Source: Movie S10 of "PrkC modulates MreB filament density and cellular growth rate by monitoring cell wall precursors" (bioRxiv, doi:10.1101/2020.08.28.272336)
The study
The authors ask how Bacillus subtilis matches cell wall synthesis to nutrient conditions, by filming fluorescently tagged cell wall proteins in live cells in different media.

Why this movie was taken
RodZ is a transmembrane protein that binds MreB and belongs to the wall-building Rod complex. Cells carry HaloTag-RodZ at the native locus (strain bYS163), labelled with the dye JF549; the methods give 1 µM for 30 min, meant as complete labelling. White signal is HaloTag-RodZ, seen by TIRF microscopy, which shows mainly the cell surface near the coverslip. Left: CH, a rich medium. Right: S750 minimal medium with glycerol, a slow-growth medium. Frames are 1 s apart with 0.5 s exposures; 120 frames. Scale bar 1 µm; no clock is printed.

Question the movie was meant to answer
How does the RodZ signal behave over time in each medium, and does it differ between the two?

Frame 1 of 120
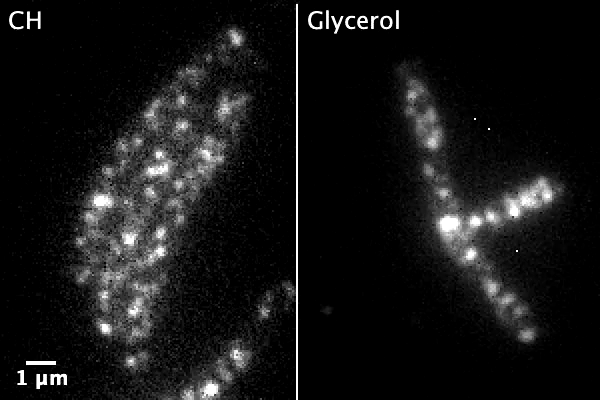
In *Bacillus subtilis*, RodZ spans the membrane and binds the short MreB filaments lying beneath it, coupling them to the Rod complex, which includes the synthases RodA and PBP2A-type enzymes that insert new peptidoglycan. From other work, MreB filaments orient around the rod's circumference and the whole complex moves that way at a few tens of nanometres per second, driven by synthesis itself, so directional motion marks active wall-building. TIRF shows only the coverslip-facing membrane, where a complex moving at that speed should cross a cell in tens of seconds. The experiment asks whether the amount or movement of RodZ changes when nutrients limit growth.

In both media RodZ is now gathered into discrete foci along the cell bodies over a fainter haze, probably dispersed or fast-diffusing molecules plus out-of-focus signal. The rich-medium cells lie packed side by side, and a few of their foci are short bars, consistent with extended or neighbouring complexes. The glycerol cells form a thin line, with another cell meeting it at an angle. The brightest focus sits at that junction, perhaps a cell-end cluster or overlapping cells. RodZ therefore still assembles into foci in slow-growth medium, but one frame cannot show which foci move, and display scaling may differ between panels.

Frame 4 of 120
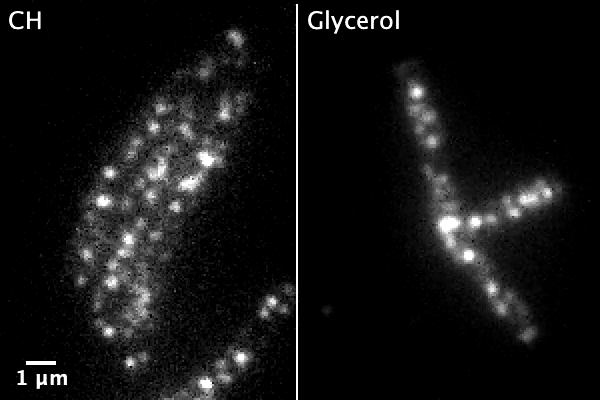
RodZ foci are turning over within seconds in both media, faster than Rod complex motion alone would explain. At the tens of nanometres per second known from other work, a complex would advance only about 0.1 µm in these 3 s, less than the width of a focus. Yet in rich medium, two neighbouring foci on one flank fade while dim signal farther along that flank condenses into a bright focus and a short bar. Such changes probably mix RodZ molecules diffusing into and out of clusters, foci coming close enough to blur together, and noise from few molecules per focus. The central bar changes shape over the same seconds, favouring neighbouring clusters over one stable filament.

Other foci hold their place in both media, including the bright one at the glycerol cells' junction. These are better candidates for RodZ held in MreB-bound complexes, but slow directional motion cannot be told from immobility yet. Glycerol cells also gain a brighter focus near one tip, so their RodZ is not frozen.

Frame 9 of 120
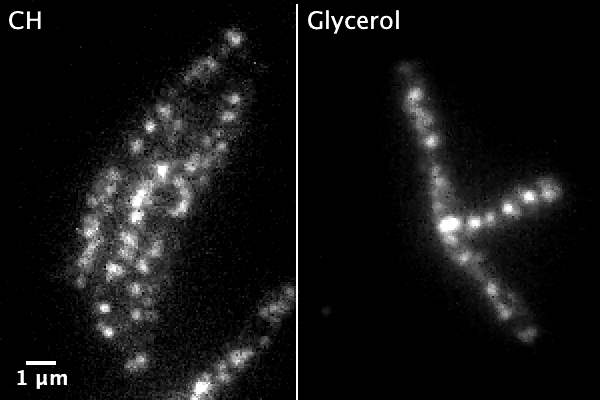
RodZ in rich medium shows two behaviours over these 5 s: some foci travel across their cells as working Rod complexes would, while others gain or lose RodZ in place. The rich-medium cells form three parallel chains. In the middle chain one focus shifts about 0.3-0.4 µm across the long axis and another, near the chain's end, about 0.25 µm; a focus in the convex-side chain moves the opposite way. Those paces, roughly 40-70 nm/s, and that orientation fit synthesis-driven travel. The tip focus stays put, arguing against whole-cell movement.

Other changes are too fast for travel. The bright flank focus and short bar lose most of their brightness within about two seconds, and a broken ring of foci appears nearby. It spans more than a typical cell width, so it is probably a chance arrangement in neighbouring cells rather than a division ring.

In glycerol more of the pattern persists, notably the junction. One side-cell focus nevertheless shifts about 0.25 µm across that cell, so RodZ travels in slow growth too.

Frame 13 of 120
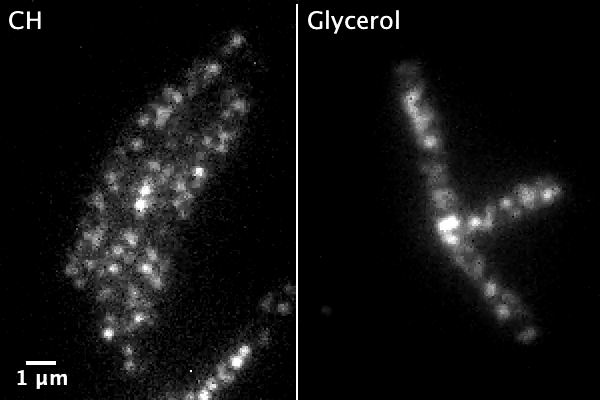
RodZ foci keep travelling across the cells while larger assemblies break up around them. In rich medium one focus of the middle chain's central pair shifts about 0.2 µm toward the concave side, one in the convex-side chain moves 0.2-0.3 µm the other way, and one high in the concave-side chain moves about 0.2 µm. Opposite headings in neighbouring cells rule out drift and fit independent Rod complexes circling each cell.

The broken ring does not last, which supports a chance arrangement: its far side straightens into a bar over about 3 s, then splits into dim foci. That loss is probably RodZ unbinding or diffusing away. In other work about half of B. subtilis RodZ molecules diffuse fast and half are in a slower state [PMC11279060], so bound and free RodZ should both appear here.

In glycerol the side-cell focus advances another 0.2 µm or so across its cell. The junction and a site about 2.7 µm along the line do not move. Such fixed RodZ may sit at septa or poles rather than in moving complexes.

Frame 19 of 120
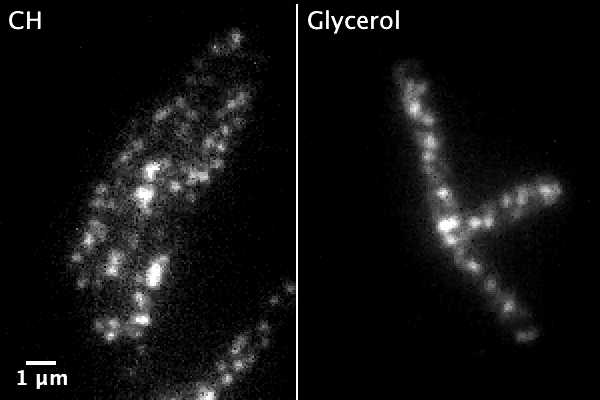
Two oppositely moving RodZ foci meet in the concave-side rich-medium chain, and their meeting makes the brightest structure in the field. One moves about 0.3 µm toward the concave edge while another, just below it, moves about 0.2 µm the other way. As they come abreast they form a bright bar roughly 1 µm long, lying closer to the cell's long axis than across it. The bar tilts over the last 3 s, as expected if its ends move in opposite directions. It is therefore probably neighbouring complexes passing, perhaps with extra RodZ between them, rather than one circumferential MreB filament.

Other foci in the concave- and convex-side chains shift 0.2-0.3 µm across their cells. Exchange continues alongside: one flank focus dims while a site about 0.8 µm away brightens within a second, too far for travel.

In glycerol a lower-line focus moves about 0.15 µm across its cell at just under 30 nm/s, and the side-cell focus slows near the cell edge. The junction and the fixed site up the line stay in place.

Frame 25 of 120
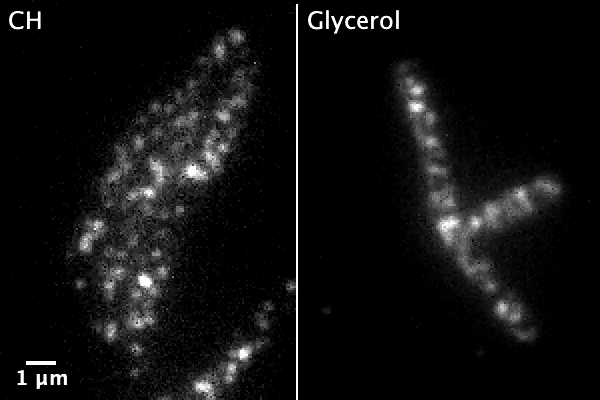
RodZ's bright bar in rich medium comes apart because its members part company. One focus keeps travelling, about 0.25 µm in these 6 s, to the concave edge of the cell. Another, on the opposite side, stays as the compact survivor and holds its place for about 3 s. This supports reading the bar as separate complexes, some moving and some paused, not one filament. Just above, a focus crosses about 0.3 µm in the other direction, and foci farther up the concave- and convex-side chains shift about 0.3 µm at 35-50 nm/s. These motions lie across the cells, as expected for circumferential wall insertion.

The central pair becomes uneven: one focus stretches into a short bar, then both dim, so RodZ occupancy also changes in place.

In glycerol, foci in the upper cell and the lower line move across their cells at roughly 20-35 nm/s. Some RodZ also forms short bands across the upper and side cells; these would fit circumferential MreB, although blurred neighbours could look similar. The junction focus persists without moving.

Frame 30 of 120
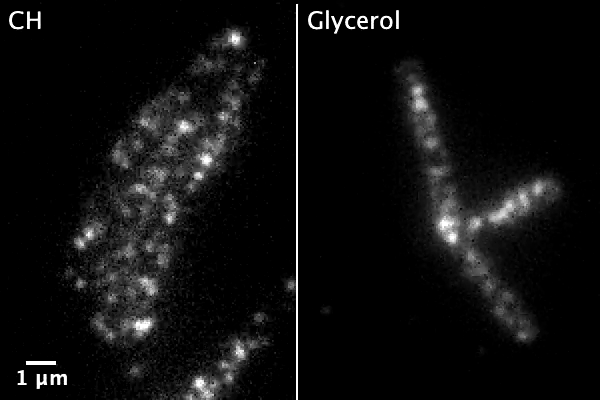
RodZ foci in glycerol travel across their cells and dim on the way, which may explain much of what looks like loss. In the lower cell two bright foci shift about 0.15-0.25 µm toward one side and fade over about 4 s, as expected if they ride around the cell and out of the thin TIRF layer; unbinding could add to the dimming. In the upper cell another moves about 0.15 µm the opposite way. Their pace is roughly 20-40 nm/s. The junction stays put, and the side cell's bands give way to a lengthwise row.

In rich medium, foci near the top of the middle chain and in the concave-side chain move about 0.2 µm across their cells. Not all RodZ moves: a compact focus toward the lower end stays near its place while stretching and dimming, and the flank focus holds for about 3 s before another strengthens roughly 0.6 µm away, too far for travel. Foci at the upper tip and inside the group brighten progressively, so bleaching alone cannot explain the changes.

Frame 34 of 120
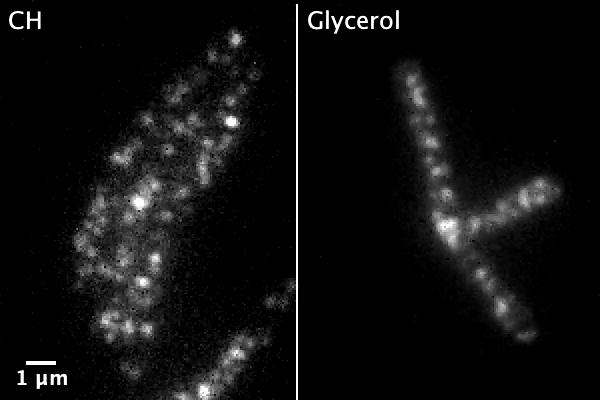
RodZ in rich medium shows its clearest travel so far while also collecting from diffuse signal. In the lower cell of the concave-side chain one focus moves steadily across the cell at about 50 nm/s, covering roughly 0.25 µm in 4 s. Foci in the middle and concave-side chains move about 0.2 µm in the opposite direction, as expected if each Rod complex runs around the cell independently.

Within the packed group a hazy patch roughly 1.5 µm across brightens and condenses over about 2 s into one compact focus. That is too much inward movement for complexes at this pace, so diffusing RodZ probably binds locally, perhaps to MreB, although out-of-focus or overlapping clusters could contribute. A flank focus holds its place for about 3 s, then weakens.

In glycerol two foci, one beside the junction and one in the lower line, move across their cells at about 25 nm/s. The lower cell regains a bright focus over about 2 s, so its earlier dimming was not simply bleaching. The junction and the fixed site up the line remain stationary.

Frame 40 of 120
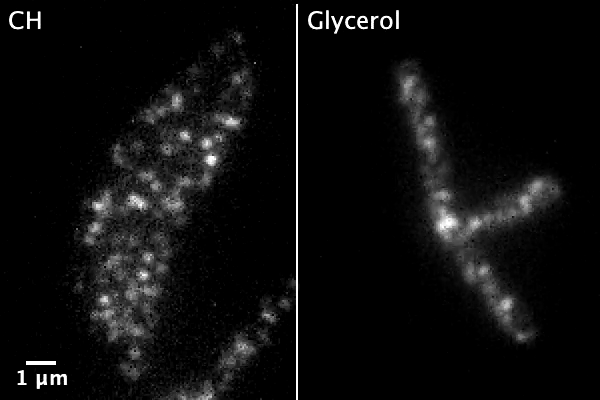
RodZ in rich medium divides plainly into travelling and resident foci. In the upper middle chain one focus shifts about 0.3 µm across the cell over 6 s, beside a dim focus that stays still, so the cell itself is not moving. In the concave-side chain the focus already crossing its cell continues at about 50 nm/s for another 0.25-0.3 µm. Others in the convex-side and lower middle chains move 35-50 nm/s. Straight paths across the axis, at speeds known for MreB, mark RodZ riding active Rod complexes.

The compact focus that condensed inside the packed group instead stays put for about 6 s, peaks midway, then stretches into a dimmer short bar: bound RodZ whose complex is paused, or a site where molecules replace one another. The tip focus largely fades.

In glycerol one upper-line focus moves about 0.2 µm across its cell at just over 20 nm/s. The junction and the fixed site up the line hold, while the side cell's signal rearranges near its tip. Travel and long residence thus coexist in slow growth.

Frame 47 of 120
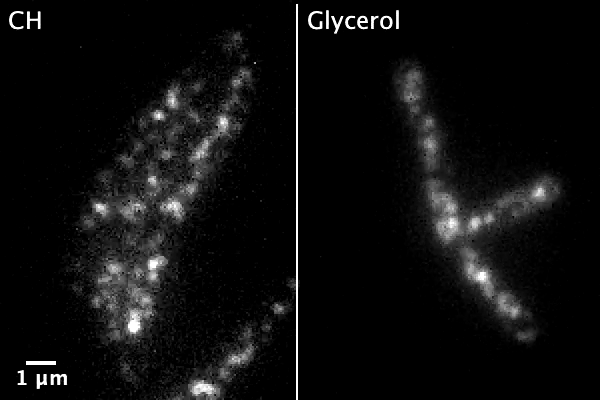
RodZ forms a beaded line about 3 µm long in the concave-side rich-medium chain, and its beads move separately. Two shift about 0.3 µm toward the packed interior while another, lower down, moves about 0.3 µm the opposite way; one between them barely moves for several seconds. A lengthwise row of foci can therefore be a set of Rod complexes, each circling its own stretch of the cell, rather than a filament along the axis. Foci in the lower cells also cross by about 0.3 µm.

The upper focus that had been travelling fades early on. Loss after several seconds of straight movement is what dissociation or passage out of the TIRF layer would give. A focus near the group's lower end brightens within seconds and holds, consistent with local capture.

In glycerol a side-cell focus moves about 0.25 µm across near the tip as signal condenses there, and one beside the junction moves similarly, both at about 37 nm/s. The junction broadens partly because this neighbour is passing. In the lower cell RodZ weakens at one site while another brightens about 1.3 µm away, too far for travel.

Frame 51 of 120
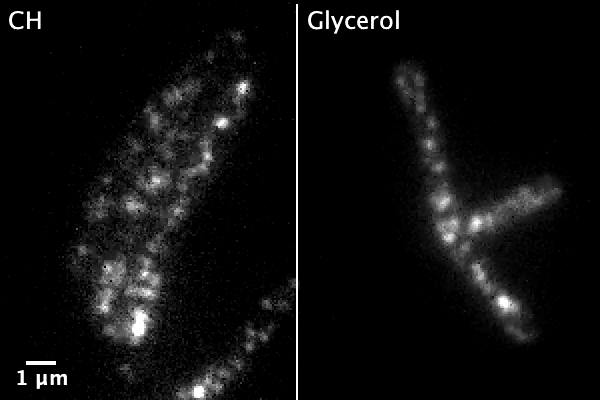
RodZ in rich medium is being retained at one site near the packed group's lower end, while travel is less conspicuous over these 4 s. The focus there brightens and lengthens along the cells' long axis without leaving its place, so capture is outpacing loss or a second cluster is filling beside it. Just above, a bright flank pair disperses within about 2 s and is replaced by stacked short bars, one about 1 µm long across the cell axis. That orientation fits RodZ along circumferential MreB, although side-by-side foci could look the same. Near the tip of the concave-side chain a focus moves about 0.2 µm across the cell, and a dim site farther along stays fixed.

In glycerol an upper-cell focus moves about 0.2 µm across its cell. The side cell's tip cluster disperses while RodZ brightens at its junction end, too far away for travel. The lower cell's newer focus strengthens over 4 s as its neighbour weakens. The junction resolves into two foci that do not move, so RodZ there is held at more than one site.

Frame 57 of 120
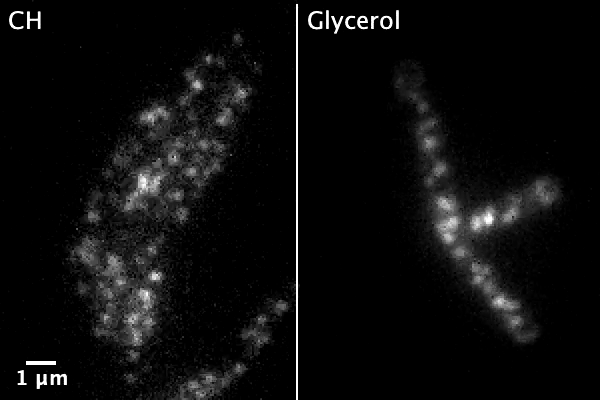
RodZ in rich medium is leaving its strongest site while other foci travel across the cells. The focus at the packed group's lower end stays bright for about a second, breaks into separate foci, then fades into a dim group by 3 s, so retention there was temporary. The stacked bars just above lose their form within about 2 s; members moving apart, unbinding, or both could do this. Close by in the middle chain two foci cross their cell at 40-50 nm/s, and one high in the convex-side chain moves about 0.25 µm. A focus in the group's middle brightens and becomes a close pair, remaining prominent while changing shape, probably as RodZ binds several neighbouring complexes.

In glycerol an upper-cell focus continues across its cell at just under 30 nm/s. The lower cell's bright focus weakens after about 2 s. The side cell's haze sharpens into spaced foci over about 4 s, consistent with capture from a mobile pool, though changing blur could contribute. The junction pair and the fixed site up the line stay in place.

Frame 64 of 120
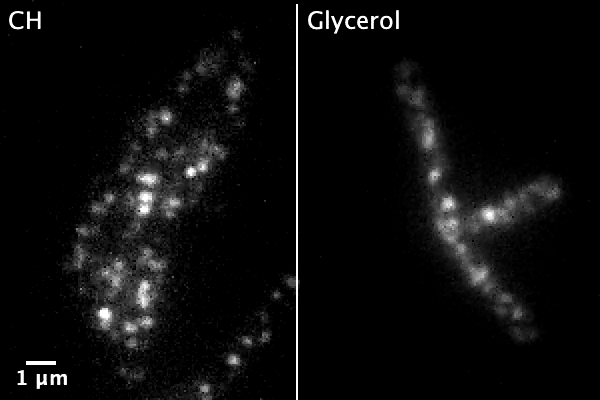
RodZ travels across the cells at several places in both media. In the upper middle rich-medium chain one focus shifts steadily by about 0.3 µm over 6 s, then dims; a neighbouring focus stays put, arguing against whole-cell drift. In the convex-side chain two foci move at about 50 nm/s, and in the lower middle chain others move in opposite directions. The pace and orientation fit circumferential wall-building, and opposing paths fit Rod complexes working independently.

Elsewhere RodZ is captured and held: a focus near the group's lower end brightens within about 2 s and then stays near one place for at least 5 s. The central patch sharpens into a short bar and a stacked pair, as RodZ concentrates at several adjacent complexes while the haze between them falls.

In glycerol two bright foci in the upper line creep across their cells at about 20 nm/s, and an earlier one farther up finishes a similar path. The side cell's bright pair blurs, then one focus sharpens again near the same place, suggesting local loss and recapture. The junction pair and the fixed site up the line do not move.

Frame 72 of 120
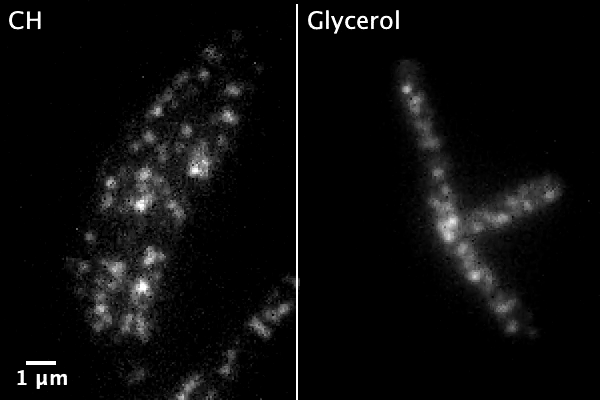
RodZ shows travel and long residence side by side in rich medium. Foci in the convex-side, middle and upper concave-side chains cross their cells, most at 25-60 nm/s and in both directions. The lower-end focus that had been held now moves off toward the convex side by about 0.3-0.4 µm over 5 s and dims, so a complex can pause and then run, or RodZ can join one already moving.

A focus on the inner flank, in the concave-side chain, keeps nearly the same position throughout, while its partner fades and a broader patch builds around it. Complexes that are moving would shift by a few tenths of a micrometre in this time, so this RodZ is probably bound where nothing is advancing, with molecules replacing one another. The central stacked pair merges into one bright focus within about 3 s, then weakens. A bar below it gives way to a compact, slowly shifting focus.

In glycerol an upper-line focus continues across its cell at just under 20 nm/s. The side cell's bright focus drops within about a second to a row of weaker ones. The junction foci and the fixed site up the line stay in place.

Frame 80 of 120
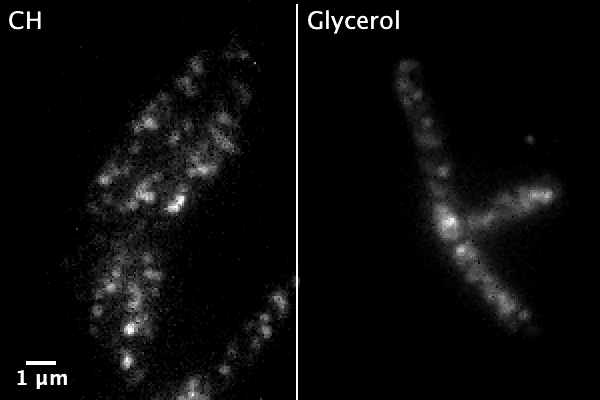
RodZ travels across rich-medium cells at several levels while one inner-flank site stays occupied. Just below that site a patch gains RodZ within about 3 s and moves across the cell by about 0.4 µm, ending as a bright short bar, so capture and travel can happen in the same complex. Foci in the lower middle chain move the same way at 25-50 nm/s, and one high in the convex-side chain moves the opposite way. At the inner flank the brightest point appears to jump about 0.4 µm in 2 s, but the original site keeps a dimmer focus: a neighbour brightened rather than one complex jumping. Near the group's end RodZ gathers anew as the older focus fades.

In glycerol an upper-cell focus moves only about 0.15 µm across its cell in 8 s, slower than most rich-medium foci. The side cell's row blurs as RodZ concentrates in a close pair near its tip, and a site beside the junction brightens and remains. Travelling and fixed RodZ therefore coexist in both media, with slower travel in these glycerol cells.

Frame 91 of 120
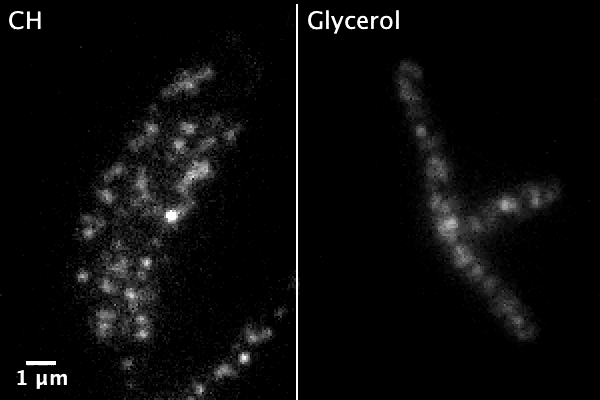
RodZ on the inner flank of the rich-medium group both spreads and travels. The bright short bar noted before stretches over about 5 s into a lengthwise streak, recondenses, stretches again and ends as the brightest compact focus. Part of this signal shifts slowly across the cell toward the concave edge, so the cycle probably mixes a moving complex with RodZ captured and lost at neighbours along the axis. Elsewhere travel is plain: foci in the upper and lower middle chain cross at about 60 nm/s in opposite directions, and two near the convex-side tip move nearly 50 nm/s, one each way. Opposing paths rule out drift. A focus near the group's lower end stays fixed for most of the interval.

In glycerol one focus near the upper septum-like site moves across its cell at just under 20 nm/s. The side cell's tip pair gives way to an evenly spaced row, then one mid-cell focus strengthens. The lower cell's foci even out and dim. The junction persists without moving. RodZ's local gain argues against bleaching alone.

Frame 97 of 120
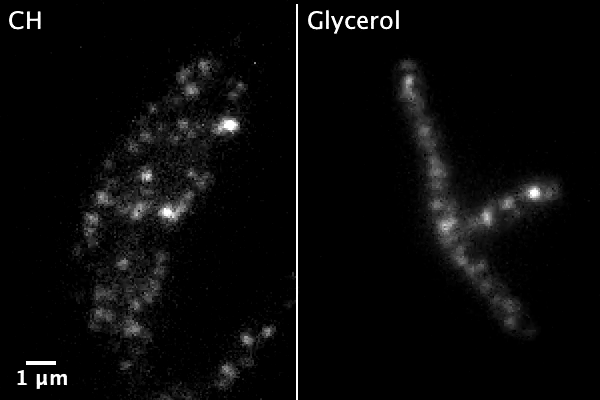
RodZ accumulates at a few sites in both media, and some of these bright clusters move. High in the concave-side rich-medium chain a dim smear gains RodZ over about 3 s and becomes the brightest cluster while shifting about 0.2-0.3 µm across the cell. RodZ is therefore joining a complex that is already advancing. Foci in the middle, convex-side and lower concave-side chains move the same way at 40-65 nm/s, while one in the convex-side chain moves oppositely at about 25 nm/s. The inner-flank focus instead dims, brightens again a second later and stays within about 0.2 µm, which fits a retained cluster, probably on MreB. Many lower-group foci weaken.

In glycerol the side cell's mid-cell focus drops within a second, then a weak site about 1 µm nearer the tip strengthens and stays bright for at least 3 s. That site already held RodZ, so local gain explains this better than travel. An upper-line focus keeps creeping across at just under 20 nm/s. Slow-growth cells thus build bright RodZ clusters quickly although their moving foci advance slowly.

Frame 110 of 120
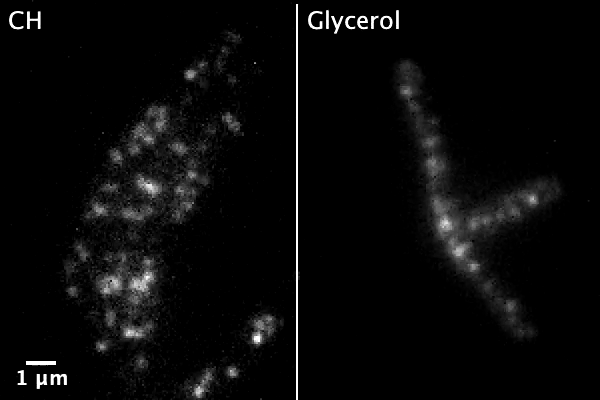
RodZ keeps circling in both media as the overall signal weakens. In rich medium foci cross their cells throughout the three chains, many at 50-70 nm/s and in both directions, several covering 0.3-0.5 µm before they fade. Just below the centre a weaker site shifts only about 0.2 µm over 10 s and peaks midway, so slow movers occur too. The inner-flank focus thins into a streak within about 2 s and does not rebuild. The central focus gains RodZ, broadens and recondenses near one place, which suggests exchange at a held cluster. In the lower group haze gathers into two bright patches about 1 µm apart over the last 2 s, too quickly for travel and consistent with capture from a mobile pool.

In glycerol the side cell's tip focus weakens and reverses: it moves to one edge, and a focus then crosses back at about 30 nm/s, covering roughly 0.2 µm. Others in the side and upper cells move similarly. The junction and an adjacent lower-cell site strengthen and stay for about 7 s, so fixed sites can regain RodZ late, although overlap could brighten the junction.

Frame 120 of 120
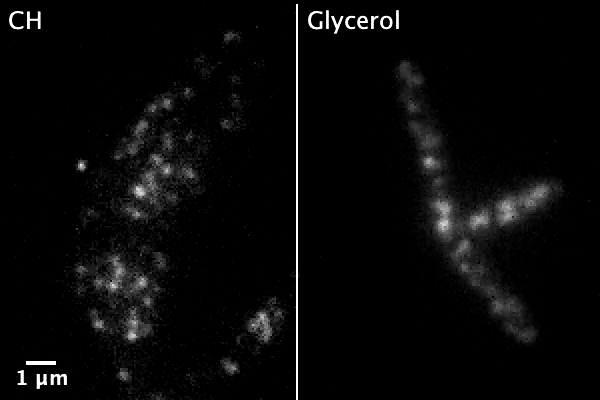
RodZ's two strong clusters in the rich-medium lower group prove temporary. One condenses and holds for about 5 s, then loses its brightness within 2 s; its neighbour spreads into a lengthwise row and fades. Other foci still travel: those high in the middle and convex-side chains and one in the lower concave-side chain cross at 50-60 nm/s, and one near the middle moves the opposite way. Active Rod complexes are therefore still running. Total signal has fallen steadily to about a third of its start in rich medium and half in glycerol, chiefly bleaching by its shape, though the medium-specific difference could include focus. An isolated focus beyond one flank appears only in the final frame, too briefly to interpret.

In glycerol a side-cell focus completes a short crossing, while the lower cell's sites beside the junction drain and the side cell gains RodZ at its junction end. The junction persists, resolving into a pair.

Over two minutes RodZ combines circumferential travel, fast exchange and fixed sites in both media. In these cells the moving foci are more frequent and somewhat faster in rich medium, and the fixed sites more prominent in glycerol.

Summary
RodZ spans the membrane and binds MreB, linking it to the Rod complex. In other work MreB moves around the cell together with this machinery [PMC5854468], at 30-60 nm/s [PMC11279060]. RodZ does this here in both media, from the first seconds to the last. Foci cross the cells at right angles to the long axis, in straight paths and in both directions, often in neighbouring cells at once. A roughly 1 µm bar in rich medium at about 18 s is two such foci passing in opposite directions; by 24 s they have separated. At about 26-40 s one rich-medium focus covers 0.7 µm at about 50 nm/s. In glycerol a side-cell focus covers about 0.6 µm over 0-22 s. Between these runs RodZ exchanges fast: about 70% of tracked foci last under 4 s, and haze condenses into foci within 2 s. That fits other work in which about half of RodZ diffuses freely [PMC11279060]. A third group stays fixed for tens of seconds, above all the glycerol cells' junction and a site 2.7 µm away. Signal falls steadily, by about 70% in rich medium and 50% in glycerol, mostly bleaching by its shape.

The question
Largely yes for behaviour, only partly for the difference. In both media RodZ mixes circumferential travel, exchange and fixed sites (compare frames 4-9, 19-25, 34-40, 57-64 and 110-114). Among foci followed for at least 8 s, 70 of 150 moved directionally in rich medium and 22 of 94 in glycerol; about 70% of these paths lay within 30° of the cross-cell direction, and scrambling the frame order left none. Per cell area that is about 1.5 times more moving foci in rich medium. Median speed was about 40 nm/s in rich medium and 28 nm/s in glycerol. The pattern of foci also lasts longer in glycerol (correlation after 5 s 0.71, against 0.45), partly because of its fixed sites. These are one field per medium with dense labelling, bleaching and unknown display scaling, so differences in speed, number or amount are suggestive and cannot be assigned to the medium.

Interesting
1. RodZ stays at fixed sites in the glycerol line: the junction, a site about 2.7 µm up the line and a weaker one about 2.5 µm down it. The spacing suggests septa or young poles, and E. coli RodZ binds the division protein FtsZ [PMC6946637]; overlapping membranes could also brighten the junction. I am sure the sites are fixed, only fairly sure they are septa. A membrane dye and an FtsZ label would tell.

2. RodZ foci moving in opposite directions pass one another, and bright bars or lengthwise rows form where they come abreast. I am fairly sure of the passing, unsure whether complexes share RodZ as they meet. Two-colour sparse labelling of RodZ with tagged MreB would show it, and blocking wall synthesis should stop the travel but spare the exchange.

3. Rich-medium cells have a RodZ-poor zone between the upper and lower groups, in two chains at the same level. It is occupied at 0 s and falls to about a fifth of the flanking signal by the end. It probably contains cell boundaries, since the averaged signal shows a gap in each chain, but the progressive loss could be membrane lifting out of the TIRF layer. My confidence in a biological cause for the loss is low. A uniform membrane marker with focus control would tell.

